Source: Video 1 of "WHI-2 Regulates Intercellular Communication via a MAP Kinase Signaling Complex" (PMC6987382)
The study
The authors use deletion strains and tagged proteins to test what WHI-2 and two related proteins do in germinated asexual spores (germlings) and hyphae, including in cell communication, cell fusion and endocytosis.

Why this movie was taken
The yeast relative of the gene has been linked to endocytosis, so dye uptake was followed over time in two strains. Left panel: wild type germlings. Right panel: a germling lacking the whi-2 gene (labelled whi-2). The greyscale signal is FM4-64, a lipophilic dye that cannot freely cross membranes; it sits in the outer leaflet of the plasma membrane and enters cells only on membrane taken up from it. Dye was added to the agar slice immediately before imaging on a spinning disk confocal microscope (100x objective). The printed clock runs from 00:00 to 44:30, read as minutes:seconds. Scale bars 10 µm, one per panel. Any white arrow is an annotation added by the authors.

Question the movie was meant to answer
Where is the dye in each strain over time, in what form does it appear, and do the two strains differ?

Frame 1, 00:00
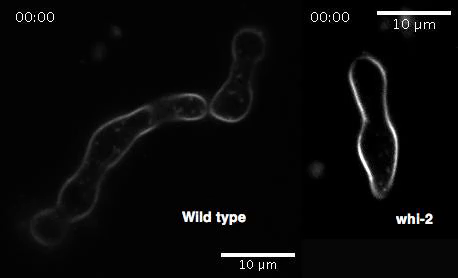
These Neurospora germlings are young fungal cells, each a spore that has put out a germ tube. A polarised cell like this continually exchanges membrane with its surface: secretory vesicles deliver new membrane and wall-building enzymes, mostly to the growing tip, while endocytosis retrieves membrane and proteins. In mature Neurospora hyphae, actin patches drive uptake from a collar just behind the tip (PMC3365027), but in young germlings the patches first form a cap at the tip itself, with others along the tube (PMC12387980). The vesicles feed endosomes that either recycle their cargo or pass it on to vacuoles. FM4-64 follows that inward route, so the experiment asks whether losing WHI-2 changes how fast membrane enters or where it goes next.

At the start, the dye mainly marks the plasma membrane in both strains, as expected just after loading. The wild type germlings, two of which lie end to end almost touching, already hold scattered small puncta, probably early endocytic vesicles or endosomes formed in the short interval before imaging. The whi-2 germling has a strongly labelled membrane and a nearly dark interior, with only a few faint spots toward its tapered end. That hints at slower uptake, but a single mutant cell, a single focal plane and possibly different dye arrival or display scaling leave the difference unproven; the stronger outline alone says nothing about endocytosis.

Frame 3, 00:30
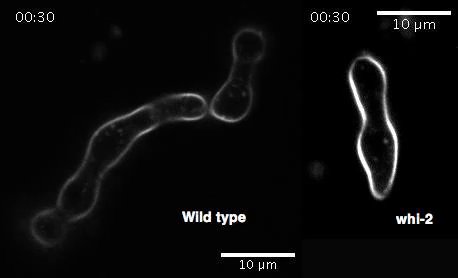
The plasma membrane is still loading with dye in both strains, and at a similar pace. FM4-64 fluoresces strongly only once it enters lipid, so brighter outlines mean more dye in the outer leaflet. The whi-2 outline gains nearly half its starting brightness in 30 seconds, now strong around almost its whole circumference, and the wild type outlines gain about as much in proportion, although they look dimmer. The mutant is already close to the top of the display range, so its real rise may be larger. Because loading is still under way, internal signal cannot yet be read as an uptake rate.

The mutant does seem to be internalising membrane: a distinct punctum now lies inside its wider half, just in from the membrane, with fainter ones deeper and near the opposite end. These are probably endocytic vesicles or early endosomes, although an organelle drifting into focus would look similar. If so, losing WHI-2 does not abolish uptake, and the nearly dark interior at the start may partly reflect timing.

Wild type puncta persist but in a changed arrangement, consistent with mobile endosomes, though 30 seconds is too long to follow any one. Neither strain shows labelled vacuoles yet.

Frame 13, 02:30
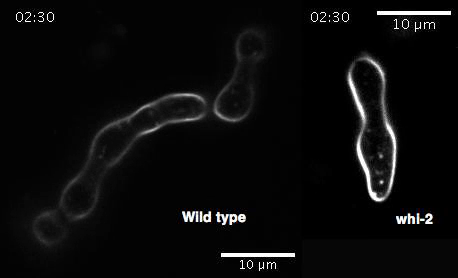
The whi-2 germling is now clearly internalising membrane. Between about one and one and a half minutes, its dye moved from sparse, faint spots into a cluster of distinct puncta, and bright ones persist in changed positions. Because FM4-64 enters only on membrane taken up from the surface, these are probably mobile endosomes gathering dye from smaller vesicles. This weakens the earlier hint of slow uptake. The puncta concentrate in the tapered half, and a bright thickening has appeared at the membrane of that end. This could be a site of active membrane turnover near a growing tip, although membrane tilting through the focal plane would look similar.

Wild type germlings still carry small, dimmer puncta that keep changing arrangement, without obvious accumulation. The larger cell's tip outline has brightened while its middle and its neighbour have dimmed, which fits a drift in focus along the tilted cells better than bleaching, so brightness cannot rank uptake between strains. The gap between the two wild type cells looks slightly wider for the same reason, and says little about whether they touch. Vacuoles remain unlabelled in both strains.

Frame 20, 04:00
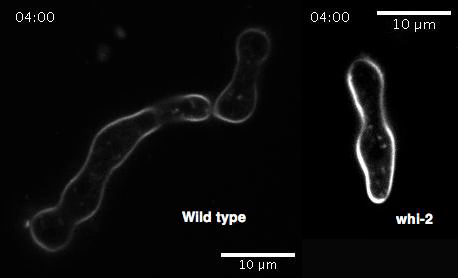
Both strains are still in the early endosomal phase: internalised membrane sits in small, mobile puncta, and no vacuole is labelled. In the whi-2 germling, the bright puncta near the tapered end have given way to several fainter ones, some now in the widest part of the cell near the neck. Endosomes probably travel along the cell, though they may also fuse, recycle dye to the surface or leave focus. Internal dye has not clearly increased. The local bulge of label at the tapered end is gone, but the rim there is now nearly as bright as the side membrane, so neither steady turnover at this end nor simple tilt is excluded.

The wild type germlings abruptly show fuller outlines and more puncta, including several near the tip facing the neighbour, but this is mainly a refocus, not a burst of uptake. In the new plane the two cells appear to touch, as they nearly did at the start. Touching outlines do not show fusion.

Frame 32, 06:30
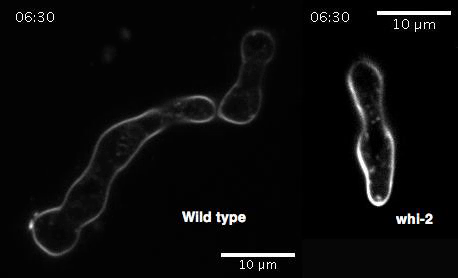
Both strains keep sorting internalised membrane through small, mobile endosomes, and neither has passed enough dye on to outline a vacuole. In the whi-2 germling, puncta come and go in the wider half over the interval, then a small group appears in and just beyond the neck, where little was labelled before. Endosomes have therefore probably spread along the cell, presumably carried on microtubules as in other filamentous fungi, though the gaps are too long to trace any one. A dark central area now lies among the puncta in the widest part; it may be an organelle that excludes dye, such as a nucleus or unlabelled vacuole.

The larger wild type germling shows much the same: faint puncta gather mid-tube around small dark areas, while others remain near the tip facing its neighbour. No steady rise in internal signal separates the strains. The two wild type cells still lie tip to tip, without visible fusion.

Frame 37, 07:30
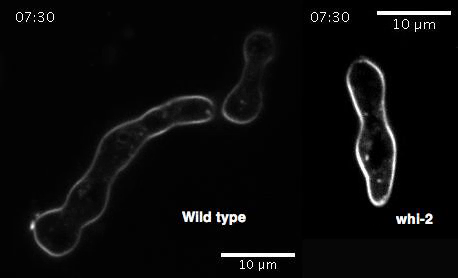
Both strains handle internalised membrane mainly in small endosomes, but the larger wild type germling may already have passed some to a bigger organelle. Its mid-tube puncta, clustered around small dark areas, now include a faint oval about 1.5 µm across with a dark centre, either a late endosome or small vacuole outlined by dye, or puncta that happen to line up around a gap. A faint cluster also appears nearer the spore, and a punctum sits just inside the tip facing the neighbour. The gap between the two cells looks wider again while that tip's outline fades, so focus still limits any judgement about contact.

In the whi-2 germling, the neck puncta are gone within 30 seconds. By 07:30 two compact spots stand out in the wider half, one bright beside the membrane and one nearer the tapered end. Endosomes may have fused or gathered more dye there, but the outline has also become sharp and even around the whole cell, so a refocus explains at least part of this.

The dark central area persists and now looks larger, with a faint haze around it. This strengthens the reading of a real dye-excluding organelle, a nucleus or unlabelled vacuole; the haze is probably endosomes or other membranes too small or out of focus to resolve.

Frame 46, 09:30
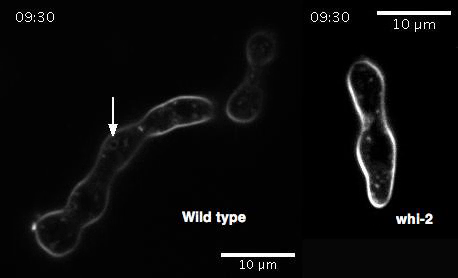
In the wild type, internalised membrane now seems to be reaching larger organelles. Mid-tube, where the authors' arrow points, dye outlines a ring about 1 µm across with a dark centre, and a fainter ring-like structure lies near the spore neck. FM4-64 stays in membrane, so a ring marks the boundary of an organelle that has received dye, probably a late endosome or a small vacuole. In growing Neurospora hyphae, the late endosomes, called prevacuolar compartments, are unusually large and appear as rings or horseshoes 1 to 3 µm across that change shape within seconds (PMC10124863), so a ring need not be a finished vacuole. The oval seen mid-tube at 07:30 may already have been such an organelle. Shapes there change between time points, so when labelling began is unclear.

The whi-2 germling still shows only puncta. They briefly reduce to two bright spots, then several gather toward the tapered end, with others near the neck and in the opposite half. Its dark central area has no clear labelled rim. Uptake therefore continues, and any difference may lie in delivery to larger organelles, but one early ring in one focal plane cannot establish that.

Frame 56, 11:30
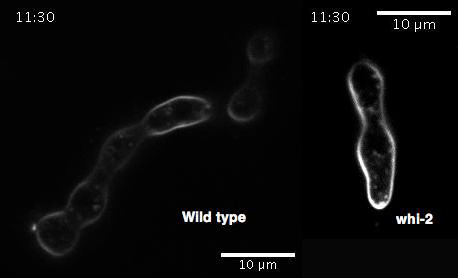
Both strains are still moving internalised membrane through endosomes, and the wild type's delivery to larger organelles remains tentative. Its mid-tube ring is gone within 30 seconds, replaced by shifting puncta and faint arcs around small dark areas. A small vacuole or late endosome may have drifted out of focus or changed shape. By 11:30 a cluster lies along one side of the swelling beside the spore, and a punctum again sits at the tip facing the neighbour.

In the whi-2 germling, bright puncta come and go, while the tapered half ends with finer puncta and haze. A faint strand now crosses the dark central area, weakening my reading of one persistent organelle. The membrane of the tapered end stays about as bright as the side membrane, as it has since about 04:00, so there is no new burst of turnover there; tilt of the tip through the focal plane could also keep it bright. Beyond the neck, a row of puncta becomes a thin line across the cell at 11:00, then breaks up; aligned endosomes or an organelle edge fit better than a completed septum. No vacuolar ring is clear there.

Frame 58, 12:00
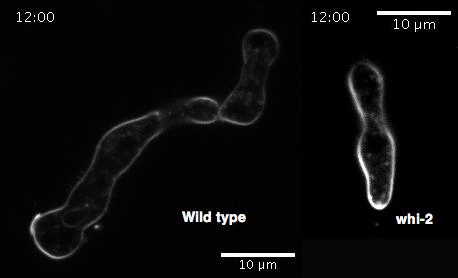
Delivery of internalised membrane to larger organelles in the wild type now looks better supported. Mid-tube, the larger germling shows a round profile up to 2 µm across with a mottled, only partly dark interior, and a thin-walled oval about 4 µm long lies at the spore neck. The first is probably a late endosome or a cluster of small vesicles, the second a larger vacuole with dye in its limiting membrane. The oval could instead be plasma membrane folded at the constriction and cut obliquely. The whole outline changed within 30 seconds because the focal plane shifted, so these structures were probably labelled before they came into view.

That shift also shows the two wild type tips meeting, so the 11:30 gap was a focal effect. A labelled boundary still separates them, with no visible opening, so they touch without evidence of fusion.

The whi-2 germling changes little: fine puncta persist in the tapered half, its tip membrane stays strongly labelled, and the dark area near the neck is clear again. It still lacks a labelled rim.

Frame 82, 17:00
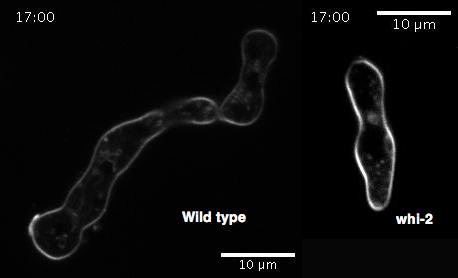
In the wild type, internalised membrane is now reaching a closely packed set of larger organelles, the clearest sign yet of delivery beyond endosomal puncta. At 14:00 two adjoining dye-rimmed rings with dark centres stand out mid-tube in the larger germling, followed by more rings, a larger oval at 15:30 and curved, tubule-like profiles. They are most elaborate at 16:00, and by 17:00 have become an irregular patch with fine strands. Such shapes fit vacuoles and their tubular extensions, but also Neurospora's large late endosomes, which appear as rings, horseshoes or short tubes and change quickly (PMC10124863). Small rings also come and go nearer the tip, and ring-like spots lie in the spore at 17:00. Labelling in several places makes a chance focal section less likely, although focus still affects what is visible.

The whi-2 germling mostly keeps separate puncta, but a compact, diffuse patch stands out in its neck at 17:00. It is probably clustered endosomes or another labelled organelle, perhaps already present within the earlier neck haze. The refocus at 16:30 that sharpens the outline also dims the rim of the tapered end, so tilt now explains its brightness better than membrane turnover. The dark area still lacks a clear labelled rim. Slower vacuolar delivery without WHI-2 remains possible, not shown.

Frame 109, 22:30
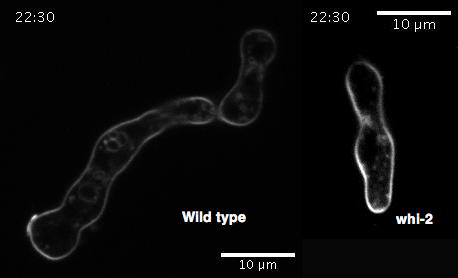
In the wild type, internalised membrane keeps collecting in round, vacuole-like organelles, now larger and more constant. From 19:00 to 22:30 the larger germling repeatedly shows dye-rimmed rings with dark centres mid-tube, first as an adjoining pair, then as a chain. By 22:30 a ring about 3 µm across encloses or overlaps smaller ones, and another of similar size lies nearer the spore. The cell outline stays fairly constant, so refocusing alone is an unlikely cause. Endosomes probably deliver dye to organelles that move and may dock or fuse, though no fusion can be followed. Separate rings now fit better than an interconnected network.

The whi-2 germling continues to label puncta, and its neck patch persists while changing shape, briefly forming a partial band and ending against one side. A second patch recurs beside the membrane of the widest part. Clustered endosomes or irregular organelles fit better than a finished septum. Without clear rings there, impaired delivery to vacuoles, or altered vacuole shape, becomes more plausible. However, the smaller wild type germling also shows mainly puncta and hazy patches at this time, so the short, compact cell type may matter as much as the missing gene.

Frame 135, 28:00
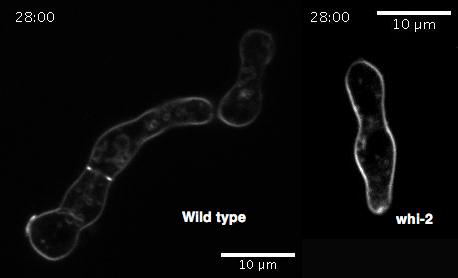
The larger wild type germling has begun to divide its tube with a septum. Paired bright spots emerge at opposite sides of the plasma membrane, faint at 23:30 and distinct by 24:00, stay in place and strengthen, and by 28:00 extend short lines inward, leaving a central gap of about 2 µm. This is what a ring of infolding membrane looks like in optical section: the dye brightens where membrane doubles back. In Neurospora, an actomyosin tangle condenses into a contractile ring that constricts with this ingrowth while new wall is built behind it, usually leaving a central pore (PMC4011870).

Dye-rimmed organelles remain on both sides, some beside the site at 26:00 and 27:00. The curved line at the spore neck could be a vacuole edge or folded membrane.

The whi-2 germling still shows mainly puncta and shifting patches, but at 23:00 one small closed ring, about 1 µm across with a darker centre, sits in its neck where the patch was. It resembles the wild type's early rings and is gone by 23:30, so it may be a late endosome or small vacuole caught in one plane, or vesicles arranged in a circle. A faint band across the neck at 23:30 fades, unlike the wild type's fixed, strengthening pair, so no septum is evident there.

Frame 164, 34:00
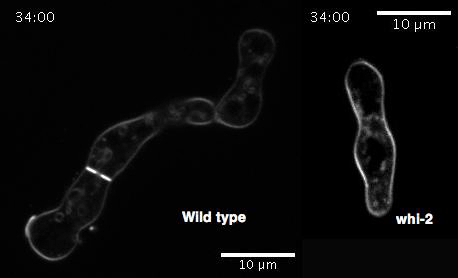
The larger wild type germling is still drawing its septum closed. The membrane infolds lengthen and brighten, narrowing the central gap from about 2 µm at 28:00 to under 1 µm by 31:00. They look continuous at 32:00, but after the focal plane shifts at 32:30 a gap of about 1 µm is visible again, and it narrows to roughly 0.4 µm by 34:00. The septum probably did not reopen; the earlier plane more likely cut the ring off-centre, where ingrowth fills in first. In mature Neurospora hyphae ingrowth takes about five and a half minutes (PMC4011870), so this germling is slower. Septa there normally keep a pore that lets cytoplasm and organelles pass.

Dye-rimmed organelles, some about 2 µm across, keep rearranging on both sides, so both compartments hold membrane delivered by endocytosis. The refocus again shows the wild type tips touching, without a visible opening.

In the whi-2 germling, puncta become more numerous around the dark area and in the tapered half, supporting continued endosomal traffic. A thin line spans its neck, slanting at 31:00 and 31:30, at a new angle at 33:00, a short bright bar at 33:30 and irregular by 34:00. A line that moves like this is not a septum; the labelled edge of a large dark compartment, or endosomes squeezed beside it, fits better. Clear closed rings are not seen in this interval.

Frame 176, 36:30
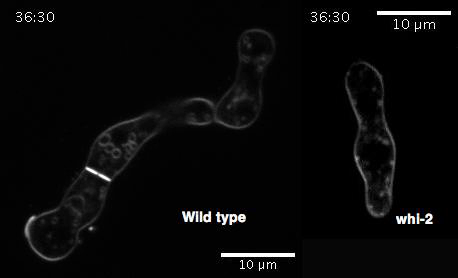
The wild type's dye-bearing organelles are reshaping within minutes while still carrying membrane delivered from the surface. In the tip-side compartment, dye-rimmed profiles go from rings to elongated and curved shapes at 35:00 and 35:30, then to a cluster of separate rings about 1 to 2 µm across by 36:30. Vacuoles or late endosomes that deform and drift through the focal plane, perhaps docking or dividing, would produce this. Separate rings may therefore be only one state of a system that also forms tubules or curved plates. Larger rings also persist on the spore side of the septum.

The septum keeps closing. Its central gap fills from both edges, and by 36:30 only a shallow dip remains, while the cell outline stays steady enough that refocusing is an unlikely cause. The ingrowth is therefore finishing; a pore smaller than the microscope resolves could remain, and no organelle can be seen crossing.

In the whi-2 germling, dye still sits mainly in puncta, which gather along the dark area at 35:30 and also appear in the half beyond the neck. The neck band becomes an arc, then a patch, further evidence against a septum. The abrupt dimming of the outline at 36:30 probably reflects focus, not membrane loss. Clear vacuolar rings are not seen here, so the contrast with wild type persists.

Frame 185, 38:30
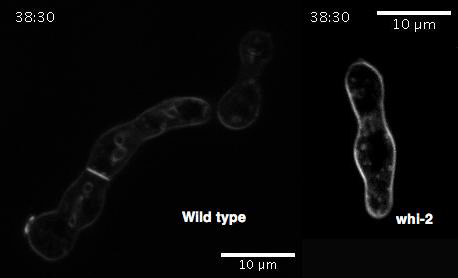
The wild type's dye-bearing organelles may be linked in places by thin tubules, not just packed side by side. On the spore side of the septum, a curved strand joins ring-like profiles at 37:30, and at 38:30 a strand runs from a ring near the septum toward the spore neck. On the tip side, the separate rings crowd into a cluster of small profiles farther along the tube, then a looped, ring-bearing profile appears at 38:30. This supports a system that shifts between round and elongated forms. Some apparent tubules could be curved plates cut edge-on, as found for late endosomes in other Neurospora cells (PMC10124863), and the focal plane changes abruptly at 38:30, so that last form may have existed out of view.

The septum's central dip becomes barely visible by 38:00, before that shift, and is not seen at 38:30. This continues the closure of the previous minutes, so narrowing is more likely than drift; a pore too small to resolve, or a plugged one, would look the same. The renewed gap between the tips is again a focal effect.

The whi-2 germling's puncta gather at the neck and along the dark area, ending as a diffuse neck patch. Clear vacuolar rings are not seen even though its outline is sharp again, so the earlier dimming was focus.

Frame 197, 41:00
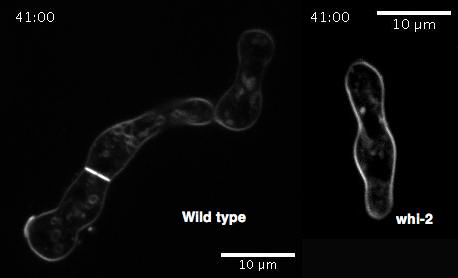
The wild type's dye-bearing organelles cluster and then loosen again within about two minutes. On the tip side of the septum, three or four adjoining rings hold together at 39:30 and 40:00, stretch out at 40:30, and become a mesh of small rings and strands along the tube by 41:00. The outline stays steady from 39:30, so this is probably real reshaping, perhaps docking and tubulation; fusion is not resolved. Rings also appear in the spore. The septum stays bright with at most a faint central dip, leaving the pore's state open.

In the whi-2 germling, puncta gather beside the neck. A line crosses the neck side of the dark area at 39:30 and 40:00, bends into a continuous curve along its border at 40:30, and breaks up by 41:00. Lasting through several time points, it fits the labelled edge of a vacuole or a tubule better than chance alignment of endosomes, so "only puncta" is too strict, though no closed ring is seen here. The smaller wild type germling also forms a neck patch, so such patches are not specific to the mutant.

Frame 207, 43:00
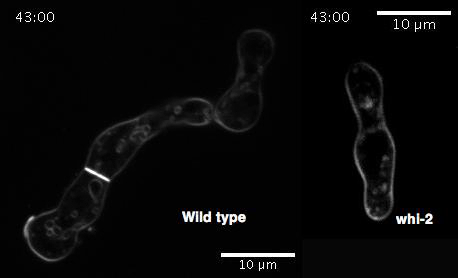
The wild type germling keeps remodelling organelles that carry endocytosed membrane, now in both compartments. On the tip side, the mesh gives way to a row of small rings by 42:00, which regather into a mid-tube cluster by 43:00. Several rings assemble in the spore and stay together from 42:00, and a teardrop-shaped vacuole about 2 to 3 µm long lies against the septum at 43:00. Vacuole docking and shape change probably drive this, though some may simply enter focus. The septum shows no clear gap, but a small pore could be missed.

In the whi-2 germling, puncta merge into a bright band beyond the neck at 42:00 and 42:30, then shrink to a patch, so this is again no septum. A broad dark area in the widest part has a faint line along its neck side from 42:30, with puncta lined along the opposite membrane. A large, poorly labelled vacuole crowding endosomes aside is plausible, and the line may be its edge. A few spots near the tapered end look faintly ring-like at 43:00, possibly small vacuoles, but they are too blurred to count as closed rings.

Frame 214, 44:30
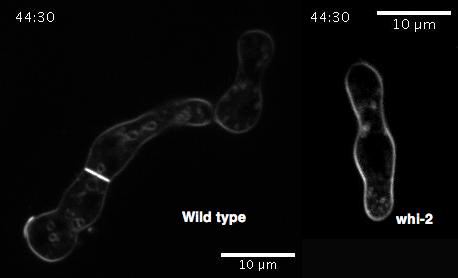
At the end, both strains still hold and move internalised membrane, but it takes different forms. In the wild type, the mid-tube cluster loosens into strands and spreads by 44:30 into a row of separate rings along the tip-side compartment. The vacuole against the septum changes from a teardrop to a flattened loop, then becomes indistinct, while a small ring sits against the septum's tip-side face from 43:30 to 44:30. No organelle is seen to pass through. The spore's cluster gives way to a curved profile, then two small rings. These organelles probably keep moving and deforming within each compartment. The septum looks unbroken, and the touching tips show no fusion.

In the whi-2 germling, a band borders the neck side of the large dark area until 44:00, then leaves a patch at one side: probably the edge of a poorly labelled vacuole with endosomes or cytoplasm beside it, not a septum. The ring-like spots of 43:00 do not persist, so they are weak evidence for labelled vacuoles. Uptake without WHI-2 is clear; altered vacuolar delivery or shape is plausible, but one mutant cell cannot establish it or compare uptake rates.

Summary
Neurospora germlings retrieve surface membrane by endocytosis, sort it through endosomes and pass some to vacuoles; FM4-64 follows that route. At 00:00 it mainly marked the plasma membrane, with small puncta in the wild type and few in the whi-2 germling. By 02:30 the mutant held distinct, probably endosomal puncta, so it also internalised membrane.

In the larger wild type germling, faint ring-shaped profiles appeared at 07:30 and 09:30, where the authors' arrow points. Repeated dye-rimmed rings with dark centres were clear from 14:00 and reached about 3 µm by 22:30. They are probably vacuoles, late endosomes or both: Neurospora's late endosomes also form 1 to 3 µm rings that change shape quickly (PMC10124863). They kept moving, forming a cluster at 36:30 and a row along the tip-side compartment at 44:30. From about 24:00 this cell built a septum, whose central gap narrowed until little was visible by 38:00. The two wild type tips touched, with no visible opening.

The mutant kept mainly puncta and shifting patches around a dark area in its widest part. It formed one clear ring, about 1 µm across, at 23:00, and lines bordering its dark areas after 31:00, all short-lived.

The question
The movie answers partly. In both strains dye stays on the plasma membrane and also enters as puncta (02:30, 06:30). Wild type dye then outlines many round organelles for the rest of the movie (14:00, 22:30, 36:30, 44:30), whereas the mutant shows puncta and patches with a single clear ring lasting one time point (17:00, 23:00, 44:30). The visible difference is therefore in how often and how lastingly large dye-rimmed organelles form. WHI-2 is not required for uptake itself. Whether its loss slows uptake or delays vacuolar delivery is not shown: there is one mutant cell, a shifting focal plane, a different display brightness in each panel and no independent vacuole marker. The smaller wild type germling, compact like the mutant, also shows mainly puncta, patches and only small ring-like spots, so cell shape or age could explain part of the contrast.

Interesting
The wild type germling divides its tube during imaging. Ingrowth lasts more than ten minutes, about twice as long as in mature hyphae (PMC4011870), while the mutant shows no septum. Septation is certain; a link to WHI-2 is only a guess, since cell age and length differ. Septum timing could be scored in many age-matched germlings, with labelled actin or myosin.

The mutant's dark area looks broader and emptier by 44:30, and the moving lines at its neck side probably mark its edge. A large, poorly labelled vacuole is plausible, but nuclei or focus could explain it; confidence is low to moderate. A vacuole lumen dye, a tagged vacuolar membrane protein and a nuclear marker, imaged in z-stacks, would decide.

The mutant lengthens from about 19 to 21 µm, its tapered end becoming blunter, so it probably grows slowly at that end, near 0.05 µm per minute. Wild type germlings at an early stage elongated at about 0.26 µm per minute in another study (PMC12387980), under other conditions. Its two lobes and neck may also reflect spores that did not fully separate, since whi-2 spore chains stop developing at the constriction stage (PMC4184795); that is a guess. Bright-field tracking of many cells with a labelled exocyst or actin marker would test whether growth is slow or poorly polarised without WHI-2.

